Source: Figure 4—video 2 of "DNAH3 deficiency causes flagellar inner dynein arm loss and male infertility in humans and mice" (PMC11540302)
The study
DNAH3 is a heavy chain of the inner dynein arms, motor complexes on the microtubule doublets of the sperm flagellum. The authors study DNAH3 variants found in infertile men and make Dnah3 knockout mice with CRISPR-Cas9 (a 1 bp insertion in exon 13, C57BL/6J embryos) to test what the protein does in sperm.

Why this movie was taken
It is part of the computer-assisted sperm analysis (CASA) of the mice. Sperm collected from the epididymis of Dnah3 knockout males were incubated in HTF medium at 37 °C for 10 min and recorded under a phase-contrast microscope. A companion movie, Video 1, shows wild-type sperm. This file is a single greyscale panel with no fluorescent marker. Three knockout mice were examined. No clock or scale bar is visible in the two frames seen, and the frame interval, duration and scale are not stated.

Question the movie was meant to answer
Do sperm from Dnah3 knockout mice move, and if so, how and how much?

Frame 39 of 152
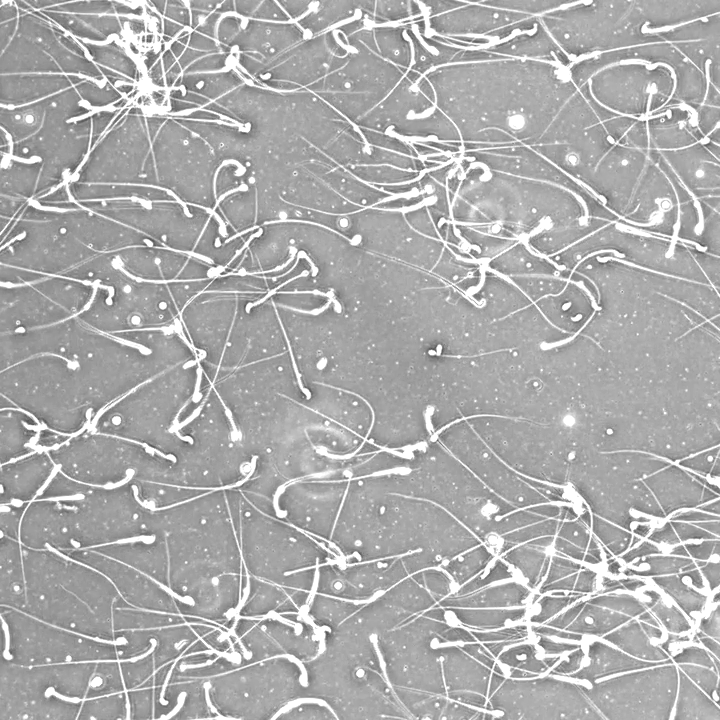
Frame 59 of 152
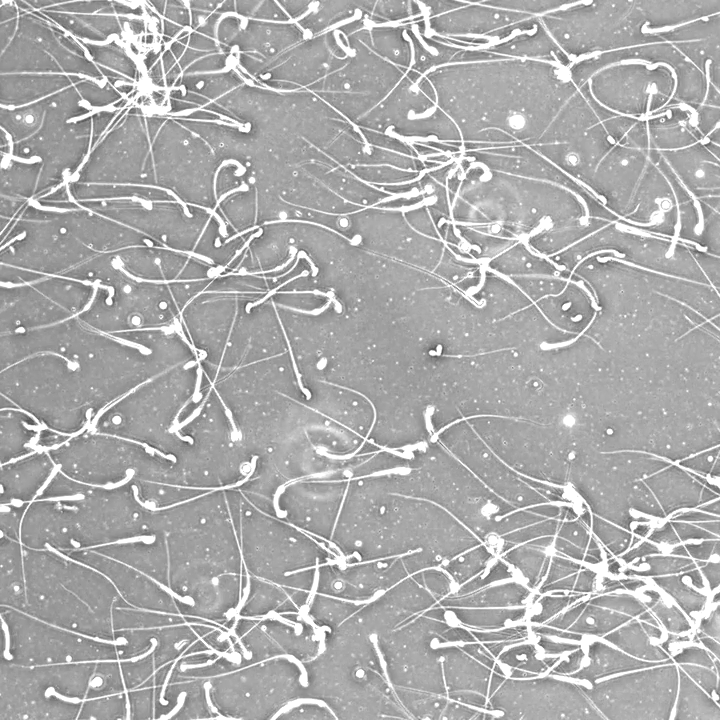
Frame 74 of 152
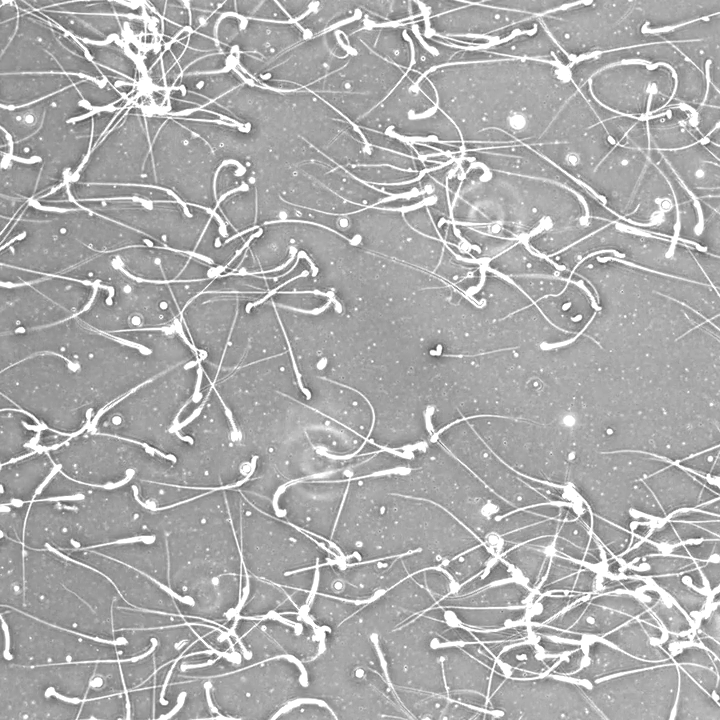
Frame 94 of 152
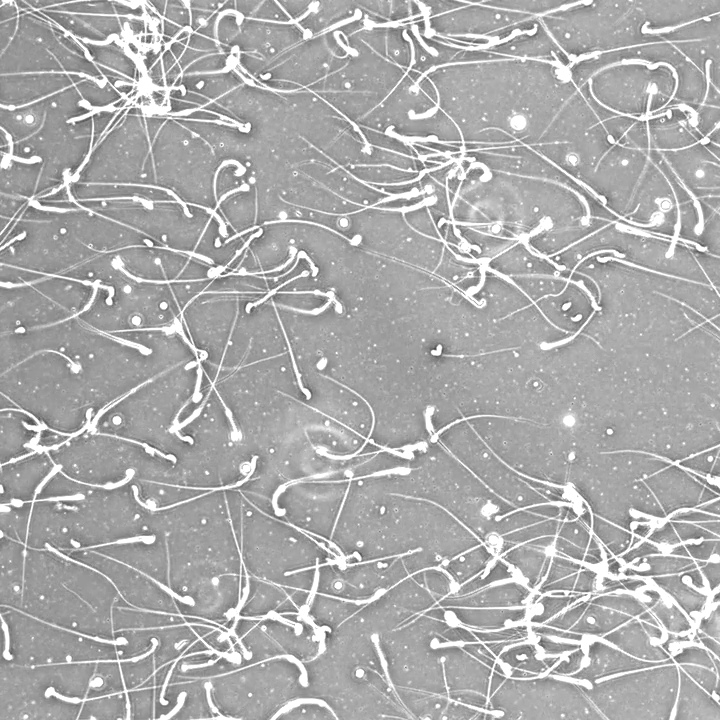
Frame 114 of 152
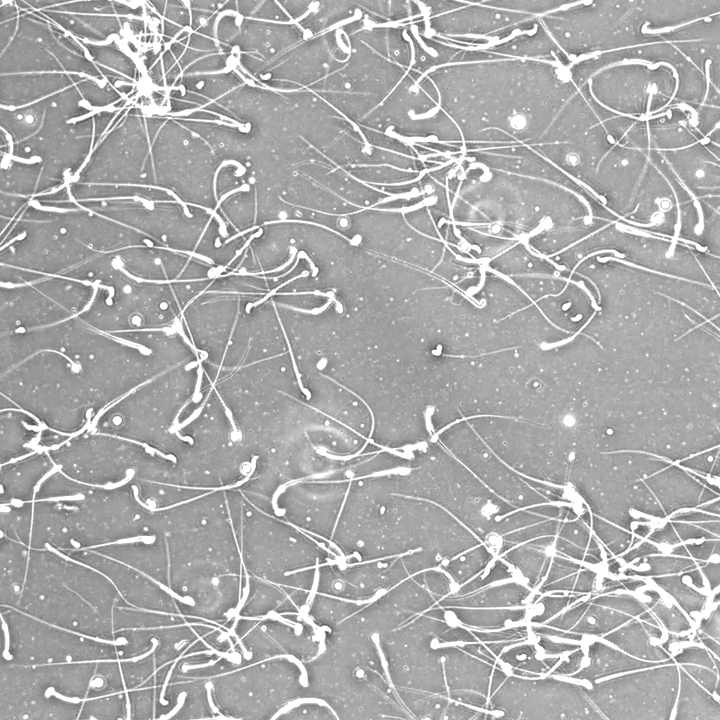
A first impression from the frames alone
The pausing sperm stops twice with its proximal flagellum arched to the same side. Seen: after the first stroke the flagellum holds an arch from about frame 26 to 130. After the second burst it settles by about frame 147-152 in a shallower arch on the same side of the image. Knowledge: in sperm of other species, raised calcium can arrest the flagellum in a strongly asymmetric curve. Inference: the beat may fail at one preferred phase, where dyneins on one side do not disengage, rather than at random points in the cycle. That would be more specific than general weakness. Only two stops in one cell are available, the second is followed for only a few frames, and a fixed structural curvature could produce the same resting shape.

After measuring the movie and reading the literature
A mutant sperm stops twice bent one way
One mouse sperm lacking the motor protein DNAH3 freezes with its visible tail bowed one way, beats again without the part near the head ever bending back, and stops bowed the same way, so the second stop is not an independent repeat; one-sided stalling is already known in other mouse mutants.

What cannot be tested comes first: the movie has no calcium or ATP manipulation, the head hook is not resolved, the wild-type movie is too crowded for a stall control, and none of 12 other cells in the knockout movie repeats the behaviour. Everything below concerns one cell and two stops.

The sperm at the left edge does behave as the first reader said. Its flagellum is nearly straight at frame 1, bows about 60 degrees towards the bottom of the image at frames 9-12, swings through straight at frame 16 and reaches about 53 degrees the other way by frames 24-26. It then holds for about a hundred file frames, its centreline moving 0.11 px per frame. A second burst lasts from frame 131 to 145, and from frame 147 the tail is still again, bowed about 35 degrees to the same side. Drift and repeated frames do not explain this.

The second stop is not an independent repeat. During the second burst bends travel towards the tip, but the proximal bend stays between about 30 and 60 degrees and never changes sign. Wherever the cell had stopped in that burst, the arch would have been on the same side. The two resting arches also differ nearly twofold, which counts against one exact phase, and in the first burst the cell did reverse. What remains is one one-sided burst.

The arch deepens from about 48 to 62 degrees between frames 40 and 100. This is not simple straightening, but tilt or contact of the unseen distal tail could do it. The head outline changes near frame 136, so rolling is possible.

Resting curvature is a serious rival: 12 of 24 hand-traced tails in this field rest at 35 degrees or more, and most tails followed over time keep a nearly constant bend. The paper reports bent flagella in the knockout.

The paper uses the movie for loss of motility, 4.37% against 71.56%. No waveform or stall side was found in the passages searched or in the figures opened. One-sided stalling is known in mouse mutants: Kif9, mostly pro-hook, with impaired switching inferred; Cfap97d1, anti-hook. Cris-deficient sperm stay anti-hook with altered calcium regulation.

Seen: two stops on one image side. Untested: cause and mechanism, including dynein locking and calcium. I make no claim about Dnah3 knockout sperm in general. At best this is a single possible new case of a known phenotype.

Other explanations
1. Intrinsic or passive resting curvature (about 0.33). For: of 24 hand-traced sperm in the field, 12 rest at 35 deg or more and 6 at 50 deg or more, median 36 deg (hand-seeded paths, two of them wobbling cells, some catching the head or a crossing tail); most of those re-traced over time keep a nearly constant bend; bent flagella are reported in the knockout. Against: frame 1 is nearly straight and the two arches differ.
2. Contact: unseen tail tip stuck, or the head touching the glass (about 0.14). For: the distal tail is outside the field and the head hardly moves in the hold. Against: the head shifts about 7-9 px in burst 2.
3. Calcium arrest or dyneins locked at one phase, as first proposed (about 0.05). No calcium, hook or ATP evidence; the unequal arches count against one exact phase.
4. Roll or tilt alone (about 0.03). The head outline changes near frame 136; it can confound all the others.
Repeated frames or compression as the cause of the hold: rejected; unique frames continue and other cells move during it.

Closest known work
Nearest: PMC7136151 (opened). Kif9 mutant mouse sperm mostly bend only to the hook side: 105 pro-hook stalls, 30 anti-hook, 18 without stall of 153; authors infer impaired switching. Same: one-sided stall in a mouse axonemal mutant and the same mechanism idea. Differs: gene, hook scored, 153 cells against 1.
PMC7444823 (opened): Cfap97d1 knockout sperm stall frequently in the anti-hook position (59.3% versus 29.6% predisposed). It cites Ttll9-/- sperm for biased anti-hook bending; that paper was not opened.
PMC3854790 (opened): Cris-deficient sperm stay anti-hook with altered calcium regulation, but keep beating.
PMC10834362 (opened): the other Dnah3 knockout; CASA only in the passages returned.
PMC6249098 (opened): dyneins in inhibited sperm tails can be passively bent; relevant to rival 1.
PMC10061002 and PMC11178939: abstracts only.
Left as new: at most, one possible one-sided stall in one Dnah3 knockout sperm.

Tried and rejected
Frozen or duplicated frames as cause of the hold (only every fifth frame repeats). Stage drift. A stall on the opposite side at frames 9-12: angle flat but the centreline still moves 1.4-1.95 px per frame in frames 10-12. Assigning pro- or anti-hook: hook not resolved. A second burst-hold-burst cell: 0 of 12, activity traces of 8 regions also gave none. A wild-type stall control: too dense.

